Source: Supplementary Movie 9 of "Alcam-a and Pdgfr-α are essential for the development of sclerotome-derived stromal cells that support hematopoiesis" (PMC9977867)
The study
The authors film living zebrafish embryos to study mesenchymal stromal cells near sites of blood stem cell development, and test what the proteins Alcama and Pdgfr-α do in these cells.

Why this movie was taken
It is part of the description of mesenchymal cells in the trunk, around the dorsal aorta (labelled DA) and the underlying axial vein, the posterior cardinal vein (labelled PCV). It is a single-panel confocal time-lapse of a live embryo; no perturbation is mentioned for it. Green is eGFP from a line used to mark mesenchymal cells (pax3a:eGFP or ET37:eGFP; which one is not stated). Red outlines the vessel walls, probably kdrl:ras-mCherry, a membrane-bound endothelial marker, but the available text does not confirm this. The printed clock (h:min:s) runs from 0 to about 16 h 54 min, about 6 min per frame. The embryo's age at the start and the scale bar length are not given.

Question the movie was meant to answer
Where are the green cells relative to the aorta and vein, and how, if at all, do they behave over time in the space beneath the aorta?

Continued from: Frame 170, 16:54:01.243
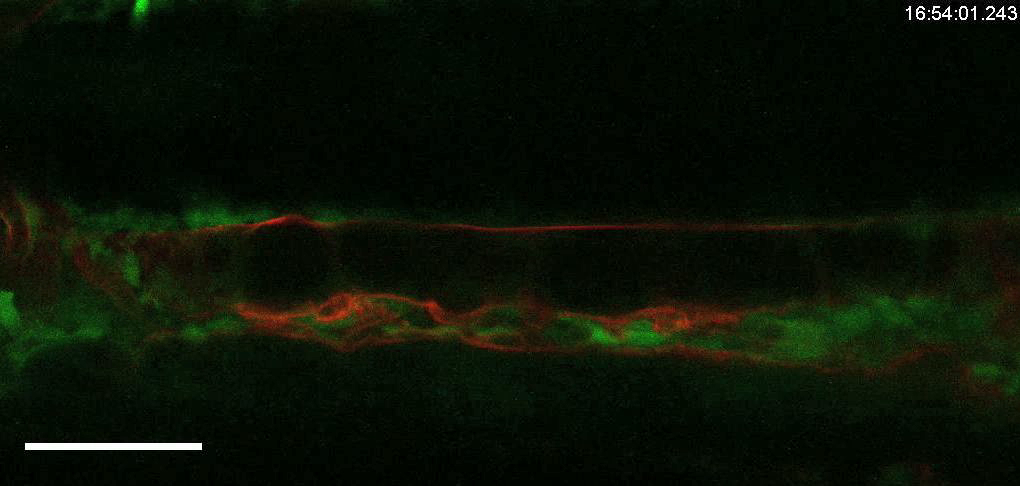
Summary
The eGFP cells occupy tissue between dorsal aorta and posterior cardinal vein, where, in zebrafish generally, haemogenic endothelium releases blood stem cell precursors. At 0:00 they already lie in this seam and above the aortic roof. Over the movie they lengthen, shorten and bend without obvious migration, shifting only with the surrounding tissue. A much brighter spindle-shaped cell, perhaps not typical stroma, keeps its site on the venous roof, cups a kdrl-outlined oval from about 4:30, loses over half its eGFP by 9:00 and flattens to an arc, so its fate is unknown.

Endothelium along the seam opens into pockets containing eGFP, first beside the spindle cell at 3:30, more widely from 7:48, although depth changes may contribute. Meanwhile, granular kdrl-like bodies come and go. Some can be followed crawling along the venous roof; one appears to pass through the aortic roof (4:00–4:36) and one to move from the vein into the seam (15:12–15:24). The kdrl-like patch above the spindle cell was probably the foot of a vessel running beside the aorta. No blood precursor is seen to emerge from the aortic floor; one unidentified body passes from aortic height to the vein at the far edge (15:18–15:48). Shared displacement of vessels and stroma is drift or embryo growth.

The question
The movie answers this partly. Location is clear: eGFP cells lie sandwiched between aortic floor and venous roof, and also above the aorta (0:00, 2:48, 6:42). Behaviour is moderately clear: the cells that can be followed remain local and reshape with the endothelium, as the spindle and lens-shaped cells show between 2:48 and 11:06. Between 6:42 and 16:42, eGFP in the seam nearest the spindle cell roughly doubles, while it falls by about a third above the aorta and hardly changes in the far seam. That argues against a general rise in reporter, but spreading, unseen migration, division or a different optical plane could explain it. The movie does not show whether these cells support or guide blood precursors.

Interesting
The aortic lumen widens until about 6:42, by roughly 13–25% at four positions, then narrows by 25–38% by 16:42, while the seam beneath becomes about 1.4–1.9 times thicker. Elsewhere, the zebrafish aorta widens to about 42 hpf and then narrows while blood stem cells emerge [PMC8085226], so this is probably maturation, with stroma and endothelium remodelling together; a tilted section could mimic part of it. Confidence is moderate. Volumetric imaging could measure lumen and seam, and local stromal ablation could test dependence.

Granular kdrl-like bodies crawl on the venous roof, one covering more than three aortic diameters between 11:48 and 12:48, and seem able to cross vessel walls. They could be macrophages carrying endothelial or blood stem cell debris; zebrafish macrophages in the caudal haematopoietic tissue take fluorescent material from blood stem cells [PMC9524573]. Confidence is high for movement, moderate for wall crossing, low for identity. An mpeg1 reporter and faster volumetric imaging would test this; macrophage depletion should remove them.

Several kdrl-outlined ovals form beside eGFP processes, including the cupped one at 6:42 and one at the aortic floor by 15:30, still present at 16:54. They could be stromal pockets around blood precursors or simply endothelial folds. Confidence is low. A runx1 or cd41 reporter with three-dimensional tracking would separate these, and photoconverting single stromal cells would show whether they arrive or stay.

